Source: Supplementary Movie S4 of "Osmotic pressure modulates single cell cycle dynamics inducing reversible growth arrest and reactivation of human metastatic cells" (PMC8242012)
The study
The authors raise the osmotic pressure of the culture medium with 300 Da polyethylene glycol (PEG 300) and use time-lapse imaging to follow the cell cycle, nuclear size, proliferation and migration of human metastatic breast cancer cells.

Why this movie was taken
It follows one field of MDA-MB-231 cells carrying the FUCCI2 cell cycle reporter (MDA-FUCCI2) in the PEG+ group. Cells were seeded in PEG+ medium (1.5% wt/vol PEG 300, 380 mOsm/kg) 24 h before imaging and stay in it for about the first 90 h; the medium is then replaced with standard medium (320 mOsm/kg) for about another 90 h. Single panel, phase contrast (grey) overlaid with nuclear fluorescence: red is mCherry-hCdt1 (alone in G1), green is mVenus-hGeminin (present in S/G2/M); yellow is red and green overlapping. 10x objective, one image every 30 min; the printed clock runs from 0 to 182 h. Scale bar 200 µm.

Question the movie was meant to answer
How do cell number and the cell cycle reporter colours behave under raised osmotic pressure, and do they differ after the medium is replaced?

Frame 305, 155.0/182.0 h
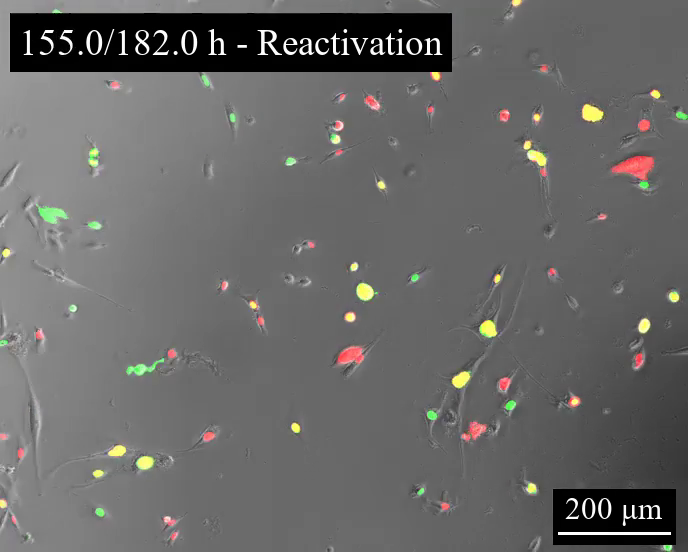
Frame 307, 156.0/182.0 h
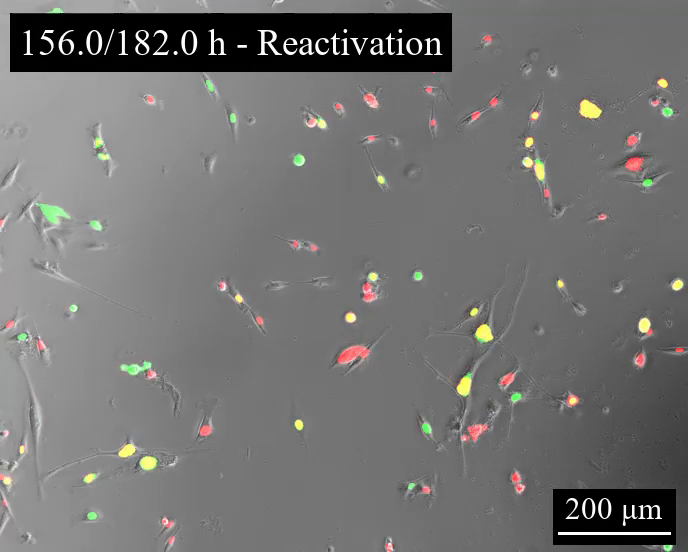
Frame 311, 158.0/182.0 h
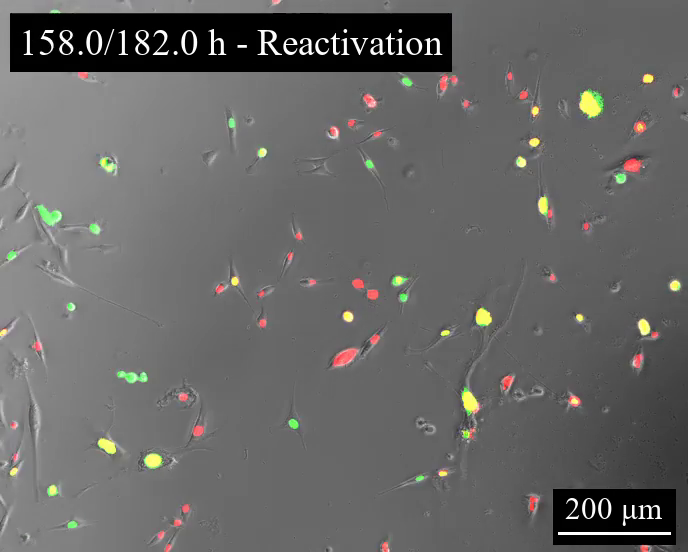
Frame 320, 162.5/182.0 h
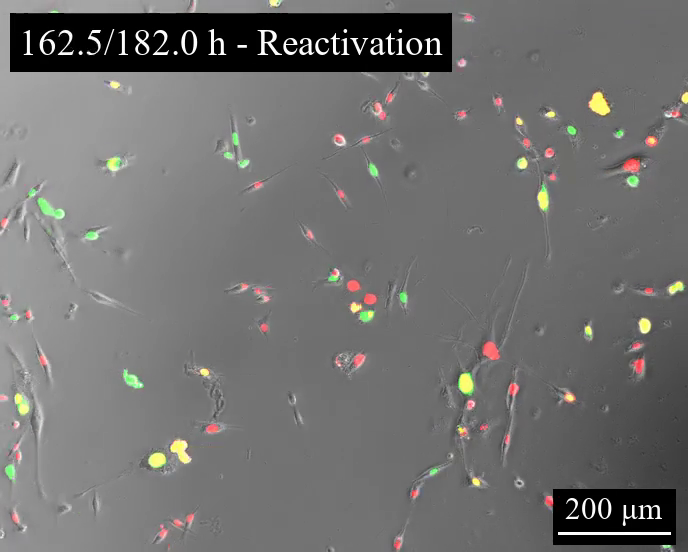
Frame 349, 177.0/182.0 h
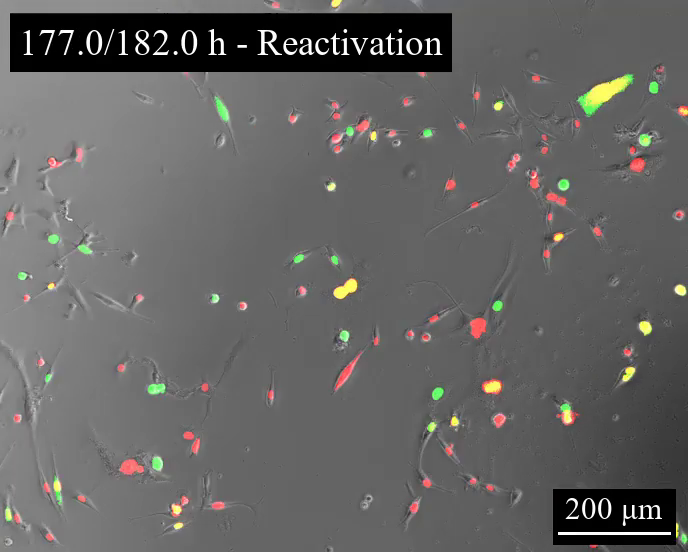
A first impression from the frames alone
Both sisters of an enlarged-cell division skip the next mitosis, about 17 h apart. Seen: both daughters gain geminin (about 139 and 145 h), stay double-positive for roughly 20-30 h, and return to hCdt1-only without a visible split. One does so by 162 h and the other after 178.5 h, the latter keeping a bilobed nucleus. Their parent had divided. Inference: a shared tendency to bypass mitosis could be inherited through damaged or missegregated chromosomes, extra centrosomes or low mitotic cyclin. Bypass timing is nevertheless set in each cell separately. If DNA replicated each time, this is a switch from dividing polyploidy to endoreplication in one generation.

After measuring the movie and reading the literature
Two large sister cells both skip cell division
After osmotic stress was lifted, both daughters of one two-nucleus breast cancer cell switched a marker of DNA copying on and then off again without visibly dividing, about 17 hours apart; whether they really copied their DNA was not measured.

First, what could not be tested: the movie has no DNA or nuclear-envelope marker, its overlay colours are saturated, and only one sister pair completes the cycle. DNA re-replication and inheritance therefore remain untested.

The core observation stands for 2 of 2 daughters of one division in one movie. A breast cancer cell in mild osmotic stress rounded up, began to separate at about 54 h, and ended as one cell with two nuclei. After the medium was replaced it gained geminin, rounded, and divided into two large single-nucleus daughters at 123.0-123.5 h.

I tracked both daughters to the end. The upper one showed geminin from 135.0 to 161.5 h, about 26.5 h. The lower one showed it from about 141 to 178.5 h, about 38 h. The exits are 17 h apart, as claimed; the reader's onsets were about 4 h late. At each exit one nucleus went in and one came out, with no area drop across the loss, no visible rounding, and long processes still attached. Division was visible at this frame rate in the parent and in a second two-nucleus cell.

The best reading is mitotic bypass, with geminin lost in interphase. Some measurements pull the other way. The upper nucleus narrowed and dipped from about 253 to 185 px just before its exit; its area was nearly flat from 140 to 156 h and only 1.34-fold at exit, reaching 1.5-fold later. Green spread beyond both nuclei before exit, and the lower nucleus became two-lobed. A flat, failed mitosis or incomplete replication is thus possible.

A tendency shared by sisters is not established. Of five other large-cell exits viewed after release, three divided, one rounded but failed to divide, and one bypassed without rounding. One matching pair, chosen after looking, can be chance. Another large sister pair was unresolved at the end. Missegregation, centrosomes, cyclin and osmotic history are untested; large objects occur in the control panel too.

The source paper does not describe or plot this in the Results, supplement text, or Figs 2, 5 and 6; its Methods were not read. Its classes have no return to G1 without mitosis, and its reactivation plots use cells that completed mitosis.

The behaviour itself is known. The nearest paper that I opened shows FUCCI red-green alternation without mitosis in paclitaxel-induced giant ovarian cancer cells (PMC5177773). What is left is one sister pair in a new setting: a new example of a known kind.

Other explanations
1. Mitosis that failed without obvious rounding, or slippage, in one or both (about 20%). For: upper nucleus narrows and loses area (253 to 185 px) at 157.5-160 h just before geminin falls; green extends outside the nucleus in both cells before exit; lower nucleus ends two-lobed. Against: processes persist and no round bright cell is seen at f311-322 or f343-355, whereas the parent and top-right giant visibly rounded. Seen features do not exclude it; no envelope or DNA marker.
2. Exit from arrested S/G2 or senescence-like state without full replication, in at least one sister (about 25%; this overlaps with bypass, which does not require full replication). For: geminin phases of 26.5 and 38 h against a reactivated median near 17-18 h (read by eye from Fig 6C); upper area nearly flat from 140 to 156 h and only 1.34-fold at exit. Against: eventual 1.5-fold growth. Paper's raised p21 under PEG is bulk, at 90 h, so it does not test these cells.
3. Identity swap or overlap with neighbour (about 3%). Against: continuous tracks, nuclei far larger than the median object of 37-63 px.
4. Display saturation or channel dropout (about 2%). Hides amplitude, not presence of green.
5. Shared inherited bias: cannot tell. For: 2 of 2. Against: 1 pair; other giants also polyploidise.

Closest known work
Nearest that I opened: PMC5177773 (passages), FUCCI time-lapse of paclitaxel-treated Hey ovarian giant cells: red-green changes without mitosis, 20% of giant cells with two rounds, nuclear area 152 to 609.6 um2. Same: FUCCI oscillation without division in giant cancer cells. Differs: drug-induced, another cell line, no sister comparison in the passages seen. What is left as new: only the setting (release from mild osmotic stress, undrugged MDA-MB-231) and one pair in which 2 of 2 sisters do it 17 h apart.
PMC13267767 (opened, passages): over 150 post-WGD HCT116 lineages after cytokinesis failure, H2B, 6 days. Same: lineages from binucleate cells. Differs: no FUCCI; passages seen do not report both sisters skipping mitosis.
Abstract only: PMC12871375 (breast cancer cells, p21-driven G2 exit and endocycling versus slippage); PMC7619399 (cyclin E, p21/Wee1-dependent bypass); PMC3277280 (Fucci, drug-induced endoreplication); PMC9960874 and PMC7215480 (MDA-MB-231 slippage after doxorubicin); PMC6721694 (heat stress, fate depends on polyploid origin). Four searches found no osmotic-release case; that is a limited search.

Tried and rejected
Track swap: rejected by step sizes and size contrast. Missed ordinary division: rejected by close views at both exits with divisions caught by the same views. Unrelated parentage: rejected by the f239-254 sequence. Fusion of the green round neighbour with the parent: not supported, since it stays distinguishable as a bright disc, though contact lasts about 20 h and the overlap hides some frames. Sister concordance above chance: not testable; the second large sister pair (centre, divided about 156 h) is geminin-positive again and unresolved at movie end. Osmotic specificity: not testable; largest S1 objects are 205 px in control and 245 px in PEG++ in the frames sampled, at a slightly coarser scale (98 against 113 px per 200 um), possibly merged neighbours. Large objects are therefore present in control too and I draw no rate.

